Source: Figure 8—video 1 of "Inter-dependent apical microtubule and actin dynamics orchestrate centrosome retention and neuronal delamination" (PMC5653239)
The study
The authors use live-tissue and super-resolution imaging of the embryonic chick spinal cord to study how newborn neurons detach from the ventricular (apical) surface of the neuroepithelium, and what actin, microtubules and the centrosome do in this process.

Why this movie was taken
To follow the centrosome and the cell outline together in a differentiating cell. Chick neural tubes were electroporated with GFP-GPI (cell membrane, green), PACT-TagRFP (centrosome, red) and pCIG-Neurog2, which promotes neuronal differentiation and also gives green nuclei. Only scattered cells are labelled. They were filmed in a cultured transverse slice by wide-field microscopy, with no drug mentioned. Single panel, cropped to the apical region of the tissue; each image is a maximum intensity projection of deconvolved optical sections. Images were acquired every 10 min; the printed clock runs from 0 to 90 min. The file holds more frames than this interval implies, so some may be repeats or annotated stills. No scale bar is visible in the first and last frames.

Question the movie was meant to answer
Does the position of the centrosome change over time, and how does this relate in time and place to any change in the shape of the cell membrane around it?

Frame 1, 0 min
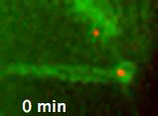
The newborn neurons of the chick spinal cord are still built like neuroepithelial cells: each keeps a thin apical process reaching the ventricle, ending in a small apical endfoot. There, adherens junctions backed by an actin cable bind it to its neighbours, and the centrosome normally sits just beneath the apical membrane, where it serves as the basal body of the primary cilium. To become a neuron, the cell must give up this attachment and withdraw toward the basal side. Neurog2 pushes the labelled cells down this path, so the movie can ask whether the centrosome moves and how that relates to any reshaping of the membrane.

At 0 min the main cell still appears attached. GFP-GPI outlines a long process that reaches the dark ventricular space and widens into an intact endfoot, with no constriction clearly resolved along it. PACT-TagRFP marks a single compact spot inside this ending, toward its basal side where the process joins it, rather than at the very tip. That could be an early departure from the apical membrane, but one blurred projection cannot show movement. A second centrosome, farther from the ventricle beside a brighter labelled profile, probably belongs to another cell whose attachment is unclear.

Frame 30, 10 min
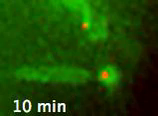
The main cell's apical process is narrowing just behind its endfoot, probably an early step in detachment. At 0 min GFP-GPI ran nearly continuously into the ending; now the process stops bluntly short of it across a dim gap, and the endfoot is rounder and brighter. This fits a thin neck, perhaps tightened by actomyosin. The cell has not necessarily been cut, since a fine membrane bridge could be too faint to resolve, or the process may have tilted out of the imaged volume.

The centrosome has not clearly moved within the cell. PACT-TagRFP still sits at the basal side of the endfoot, facing the neck; nearly all of its shift is shared by the endfoot and much of it by the ventricular border, so the tissue has drifted. The narrowing therefore appears while the centrosome is still on the apical side; to keep it, the cell would have to bring it through this neck or make its cut farther apically.

The second centrosome now lies against a bright membrane process, supporting its assignment to another cell.

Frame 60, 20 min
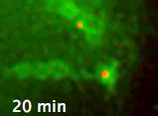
The main cell is still joined to its endfoot, now by a thinner and longer neck. GFP-GPI reveals a faint strand across what looked like a gap at 10 min, so the process had not been cut there. The broad part of the process now ends farther basally, as if cytoplasm has withdrawn and left a narrow membrane tether; local actomyosin squeezing could also contribute. The endfoot has changed from rounded to triangular, flaring along the ventricular border. This fits junctions still holding its rim while the process pulls from behind, although endfeet in this tissue also put out actin-based lateral protrusions just below the junctions (PMC8995095).

PACT-TagRFP remains at the basal side of the endfoot, near the mouth of the neck. The centrosome has therefore not followed the withdrawing process, and the neck is lengthening basal to it.

In the neighbouring cell, the centrosome and the membrane around it have shifted slightly basally together, so it has not clearly moved within that cell. It lies along membrane continuing toward the ventricle, suggesting a centrosome set back from its apical ending, although overlapping cells could look similar.

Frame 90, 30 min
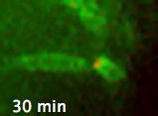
The centrosome now lies at the extreme basal corner of the endfoot, facing the process, the first clear change in its place within this cell. At 20 min PACT-TagRFP was well inside the endfoot; its distance from the basal edge has more than halved, while its distance to the far apical rim has roughly doubled because the endfoot itself has lengthened. In the tissue, however, the centrosome has shifted no farther basally than the ventricular border. It may therefore have been drawn toward the neck, or the endfoot may have stretched away from it toward the ventricle. The signal is also stretched, perhaps because the two centrioles are partly resolved, or because of motion or blur. Microtubule or actomyosin forces could reposition it, but neither is labelled.

The broad process has meanwhile re-extended, leaving only a short, dim gap before the endfoot. The withdrawal I suggested at 20 min was therefore not steady retraction; cytoplasm may move back and forth, or the cell may have tilted. GFP-GPI shows no clear bridge across the gap, but the tether hidden at 10 min makes this weak evidence for a cut. The constriction thus preceded this change in centrosome position, and the centrosome is still on its apical side.

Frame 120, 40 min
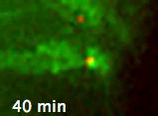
The main cell is still attached, and its centrosome now sits right at the junction between process and endfoot. GFP-GPI again runs almost continuously from the process to the basal edge of the endfoot, tapering toward the PACT-TagRFP spot. The dim gap at 30 min was therefore probably not a cut, and the neck seems to open and narrow rather than tighten steadily.

The centrosome has made no clear further basal progress: its shift is about that of the ventricular border, so it is mostly tissue drift. It is now compact and overlaps bright membrane, as expected if it is lodged at the mouth of the neck. The endfoot has become shorter, with its brightest membrane gathered around the centrosome, so the lengthening at 30 min was partly reversed, and part of the centrosome's apparent retreat then reflected that stretch.

The process is broader and ragged, perhaps from cytoplasm surging apically or membrane ruffling, although an overlapping labelled cell could contribute. A second centrosome is sharp again beside the neighbouring profile, but its cell remains uncertain.

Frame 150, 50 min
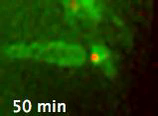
The main cell has narrowed sharply again just basal to its centrosome, and the two sides of the neck now look like separate compartments. GFP-GPI outlines a smooth, rounded end to the process, facing the endfoot across a dark gap that was nearly bridged at 40 min. The ragged outline seen then has become a blunt, swollen tip, as if cytoplasm has filled the process up to a tight neck. Actomyosin contraction could produce this, but actin is unlabelled. After the earlier reversals I would not call the gap a cut.

PACT-TagRFP stays at the endfoot's basal edge, moving little relative to it. If the neck were severed here, the centrosome would be lost with the endfoot; in earlier work on this tissue, neurons undergoing apical abscission kept it. A hidden tether therefore remains likely. The endfoot still trails along the ventricular border, suggesting that its junctions hold.

A blurred second centrosome lies farther basally beside the neighbouring profile, but it has jumped mainly sideways, along the tissue, so I cannot tell whether it moved within its cell.

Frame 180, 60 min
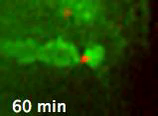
The main cell's centrosome is now entering the neck itself, the step needed if the neuron is to keep it when the endfoot is shed. PACT-TagRFP has moved from the endfoot's basal edge into the narrow space between endfoot and process, and overlaps the endfoot membrane much less. Part of its basal shift is shared by the endfoot and tissue, so the movement within the cell is small, but its new position is distinct.

The blunt process has tapered toward the centrosome, nearly closing the gap seen at 50 min. This strengthens the case for a hidden tether then, with the centrosome now lodged in the narrowest part of the cell. Microtubule pulling or actomyosin flow could be drawing it through; neither is labelled.

The endfoot has rounded up and brightened as its extension along the ventricular border faded. Its rim may be losing its hold on neighbours, although a change in tilt could also hide that extension.

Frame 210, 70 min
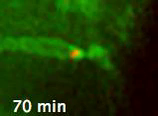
The main cell's centrosome has passed to the process side of the constriction, so a cut at the present neck would leave it with the neuron rather than the shed endfoot. The distance from PACT-TagRFP to the middle of the endfoot has doubled in 10 min, because the centrosome moved basally while the endfoot stayed nearly in place, so drift cannot explain their separation. It now lies within the tapered tip of the process, and the narrow neck is apical to it.

The centrosome may have been drawn through a briefly widened neck. Alternatively, the old neck may have relaxed and a new one formed apical to the centrosome: the bright membrane now capping it could be former endfoot membrane, and the remaining endfoot is dimmer. Ten-minute sampling cannot separate these routes.

GFP-GPI shows a clear bridge across the neck, so the cell is probably not yet cut. The swollen process has become slender, perhaps under tension or as cytoplasm redistributed. The endfoot again trails along the ventricular border, weakening my suggestion at 60 min that its rim was letting go.

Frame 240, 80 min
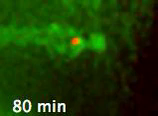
The main cell keeps its centrosome on the neuronal side of the neck, so the crossing seen by 70 min has held for another 10 min. PACT-TagRFP is compact again and has barely changed its distance from the endfoot, because both shifted together with the tissue. It sits just behind the process tip, with GFP-GPI membrane apical to it.

The process has changed most: its slender tip has swollen into a broad, uneven compartment around the centrosome, with membrane bulging to both sides. Cytoplasm may be backing up behind the narrow neck, or the cortex may be ruffling; similar broadening was present from 40 to 60 min and had gone by 70 min.

A GFP-GPI bridge still clearly crosses the neck, about as strong relative to its surroundings as 10 min ago, so the cut is not evident. The endfoot has become compact and square, and its trailing extension is no longer visible. It may be releasing its hold along the ventricular border, but that extension has vanished and returned before, so tilt remains possible.

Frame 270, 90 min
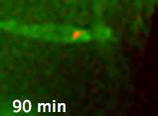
The main cell keeps its centrosome on the side the neuron would retain, but whether it has now shed its endfoot cannot be decided. The process ends in a smooth, blunt tip, and the GFP-GPI bridge that crossed the neck at 80 min is no longer distinct. It has not given way to a dark gap, however: a haze as bright as a weak bridge fills the space, and the endfoot has dimmed as well. Earlier tethers also vanished and reappeared, so the cut is possible but unproven.

PACT-TagRFP lies slightly farther from the endfoot, because the process tip, neck and endfoot all moved apically while the centrosome stayed put. The centrosome therefore sits deeper inside the process, with more membrane apical to it, perhaps because the tip relaxed forward as the bulge around it disappeared. Its signal is stretched toward the tip, perhaps from partly resolved centrioles or blur.

The broad, bulging process has become slender and straight, so that swelling was transient again. The endfoot is dimmer and less defined, as a shed fragment might be, though focus could explain this.

Across the movie, narrowing began while the centrosome was apical; the centrosome then crossed to the neuronal side by 70 min and stayed there, with the constriction apical to it. This order fits the two being coordinated but does not show which drives the other.

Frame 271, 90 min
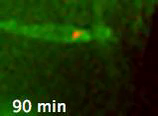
The main cell shows no change here, because this frame repeats the 90 min image: the clock is the same, and the centrosome, process tip and endfoot are all unaltered. It adds no biological time, so the stillness does not mean that the neck has stabilised or that the endfoot has finished separating.

The evidence therefore ends with PACT-TagRFP on the neuronal side of the constriction, just behind the blunt process tip, and the GFP-GPI-labelled endfoot still near the ventricular border across a hazy gap. A completed cut would be supported if the process later withdrew basally with its centrosome while the endfoot stayed behind, but the movie shows no such withdrawal. The centrosome's crossing is thus better supported than abscission itself.

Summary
A newborn spinal cord neuron must release its apical attachment to leave the ventricular surface. In earlier work on chick spinal cord, it does so by constricting its apical end and leaving the tip behind with the primary cilium (PMC7892903), while keeping the centrosome. At 0 min, the Neurog2-expressing cell had a nearly continuous process, with its centrosome at the basal side of the endfoot. The process narrowed basal to the centrosome by 10 min, then appeared to open and narrow again; faint or returning membrane links argue against an early cut. The centrosome lay at the endfoot's basal corner at 30 min, was still there at 50 min, entered the neck at about 60 min, and lay on the process side by 70 min. It stayed there at 80 and 90 min, so a cut at the neck would leave it with the neuron. Actomyosin probably tightens the neck, but neither actin nor myosin is labelled. A clear membrane bridge still joined the endfoot at 70 and 80 min. At 90 min haze hides whether it remained; completed abscission is not shown.

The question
The centrosome does change position, and the movie answers the question partly. Narrowing is visible by 10 min, before the first clear change in the centrosome's place within the endfoot at 30 min, which may partly reflect the endfoot stretching away from it. At 30 and 50 min, PACT-TagRFP lies at the endfoot's basal edge, facing the constriction. The decisive step falls between 60 and 70 min, when its distance from the middle of the endfoot doubles; by 70 min it is on the process side, and at 80 and 90 min the neck lies apical to it. The shift relative to both process and endfoot rules out tissue drift alone. The membrane therefore constricts beside the centrosome, and its final narrowing is apical to it. One clearly followed cell, 10 min sampling and blurred projections cannot establish cause, the exact route or the moment of cutting.

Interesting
1. The neck seems to narrow, relax and narrow again (10–50 min), perhaps through pulsed contraction. Confidence is moderate, because each state is a single time point and tilt can hide tethers. Faster volumetric imaging of membrane and myosin, with acute myosin inhibition, would test this.

2. The final neck may be a new constriction apical to the centrosome, formed from former endfoot, rather than the original neck crossed by the centrosome. The membrane capping the centrosome from 70 min, as the remaining endfoot dims, fits this, but confidence is low. Photoconverting endfoot membrane and imaging every minute between 50 and 70 min would separate the routes.

3. The process is broad near the neck from 40 to 60 min, slender at 70 min, swollen at 80 min and slender again at 90 min, perhaps because cytoplasm collects behind a constriction. Confidence in the shape change is moderate, but in its cause low, since ruffling or an overlapping cell could contribute, and the 80 min swelling coincides with a clear bridge. A cytoplasmic volume marker and photobleaching across the neck would test flow and whether the compartments remain connected.

